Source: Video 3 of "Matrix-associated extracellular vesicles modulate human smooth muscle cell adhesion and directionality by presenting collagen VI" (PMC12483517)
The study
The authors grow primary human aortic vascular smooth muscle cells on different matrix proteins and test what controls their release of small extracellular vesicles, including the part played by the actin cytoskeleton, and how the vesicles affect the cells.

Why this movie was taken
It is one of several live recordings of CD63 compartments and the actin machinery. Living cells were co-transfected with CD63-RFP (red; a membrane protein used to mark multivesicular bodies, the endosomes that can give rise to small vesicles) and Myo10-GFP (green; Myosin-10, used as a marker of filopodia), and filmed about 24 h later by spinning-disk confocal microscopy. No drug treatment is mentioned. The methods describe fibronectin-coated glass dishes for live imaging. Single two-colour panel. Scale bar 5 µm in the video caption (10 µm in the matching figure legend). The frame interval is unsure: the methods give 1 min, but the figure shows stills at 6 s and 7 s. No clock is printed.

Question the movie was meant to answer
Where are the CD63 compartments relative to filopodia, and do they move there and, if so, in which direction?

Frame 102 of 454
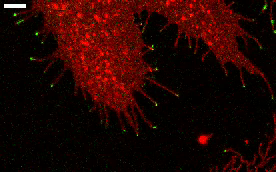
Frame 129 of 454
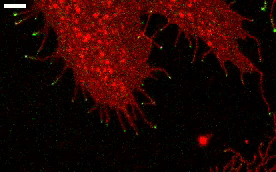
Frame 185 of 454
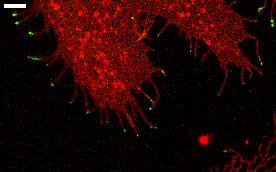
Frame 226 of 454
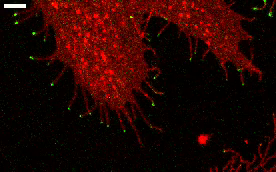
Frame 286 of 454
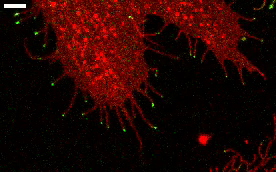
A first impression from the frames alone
A bright CD63 spot waits at a filopodial base, then moves outward along the shaft. Seen in frames: a distinct CD63 spot sits at the base of the straightened filopodium (clear in the close-ups at 181, 185 and 193). By 206 it lies farther out on the shaft and the base is empty, while the notes record that the Myosin-10 tip stayed in place. It then dims. This is the only clear run toward a tip that the notes followed across successive images. The pause and then rapid departure suggest capture and release rather than slow diffusion. Myosin-10 is not visibly enriched on it, so Myosin-10 carriage is unsupported. Inference: probably an endosome-sized compartment, but a surface patch, or a membrane bulge moving along the shaft, would look the same.

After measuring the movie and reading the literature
CD63 spot moves partway out a filopodium
Once in this movie, a bright CD63 spot waits at the root of one thin cell protrusion, then moves about 2.4 µm outward and stops halfway; the authors already show this same event with arrows in their Figure 2F.

The event is real, it is a single event, and the authors have published it. In a vascular smooth muscle cell expressing CD63-RFP and Myosin-10-GFP, a bright CD63 spot appears at the root of one filopodium at frame 170, stays for eight distinct images, then moves outward from frame 200. The file has only 121 distinct images, each shown three or four times, so the run itself covers five steps.

No plasma membrane marker, lumen marker or true frame interval accompanies this spot, so its identity and driving force remain untested. What is seen: it sits at 3.5 px along the shaft (SD 0.7), then moves to 5.4, 8.7, 11.6, 12.7 and 13.8 px, about 2.4 µm. Static debris moves at most 0.5 px and the Myosin-10 tip holds still during the run. Brightness is steady until frame 210, then falls almost to shaft level. A spot reappears at frame 226 at the stopping place, which argues against fusion but leaves identity across the gap inferred. Green on the spot is only slightly above the shaft.

I tested the steps. With the mobility of the pause, such a shift never occurred in 200,000 simulations, so the spot was indeed freed from something or pushed. But a spot freed to diffuse with the run's own step size makes a shift this large, in either direction, in 29% of simulations. 'Capture and release' fits; active transport is not shown. The spot is also no wider than resolution and shaft allow, so an endosome (about 70%) is not separated from a surface patch.

I cannot say how often this happens. Two automatic detectors failed to return the known run, so they cannot count others. One weaker outward shift in the other lobe may be shape change. Nine filopodia in the pHluorin movie showed no moving spot, but acidic endosomes would be dark there. Videos 1 and 2 are not informative.

Figure 2F shows this filopodium and spot before and after the move, and the text calls it anterograde MVB transport toward the tip. The stills match frames 196-199 and 207-210, so the printed 6 and 7 s look like playback times (inference). The legend says 'to the filopodia tip', but the spot stops halfway. Pause, stop and single-event count are refinements. Outside the source, the nearest opened paper places CD63 and endosome markers at filopodial bases and tips. Interest is low.

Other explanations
1. Endosome released, then diffusing in the shaft rather than driven: about as likely as active drive. Test: a check, not excluded; needs more events and real times.
2. Surface patch of CD63: about 15%. For: shaft membrane is CD63 positive; filopodia are lit in the pHluorin movie. Against: the spot stays compact and steady for eleven images. Test needed, not possible here: plasma membrane marker.
3. Travelling membrane bulge or fold: about 10%. For: width is at the resolution limit. Against: no clear widening across the shaft at u54-u55 or u60. Same missing test.
4. Two unrelated spots or noise: under 5% for u45-u56; perhaps 30% for linking u55 to u60.
5. Drift, bleaching, focus of the whole field, or tip retraction: excluded.
6. Dimming as secretion: not supported; a spot re-brightens at the same place at u60. Axial movement fits better. The authors saw no burst in filopodia.

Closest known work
Nearest is the source, PMC12483517 (opened): same event, Figure 2F. Left over: the pause at the root, the halfway stop and the single-event count, as refinements only.
PMC12803517 (opened, passages; Secreted exosomes induce filopodia formation): CD63 at filopodial tips in HT1080; endosomes at and fusing with the plasma membrane a median 20 s before filopodia form; Rab27b at neuronal filopodial bases (63%) more than tips (37%). Same: CD63/MVE markers at bases. Differs: other cells, no base-to-shaft run in the passages read.
PMC7968926 (opened, passages): Myosin-10-linked Sonic Hedgehog recovery to cytoneme tips, about 0.25 µm/s. Same: outward cargo in a thin protrusion. Differs: other cargo, FRAP.
PMC5077179 (title and abstract only): Myosin 10 reaches tips by diffusion plus active movement.
PMC11257967 (title and abstract only): review of protrusions in transfer of material.

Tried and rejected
Drift, tip retraction, bleaching or focus as causes: rejected. The cell-edge measure in a check was contaminated by the spot and not used.
Automatic counting of outward and inward runs failed twice: neither detector returned the known run as a track, and flagged tracks, both outward and inward, lie mostly in the changing right lobe. No event rate or outward/inward bias can therefore be given; the count of one is by eye.
One other outward candidate, right lobe, (255,69) at u66-u67 to (262,74) at u75 (f249-285), moved as the process narrowed and lengthened, so shape change may explain it. The same chain also shows inward shifts later. Cleft spots at u104-u114 sit at filopodia crossings.

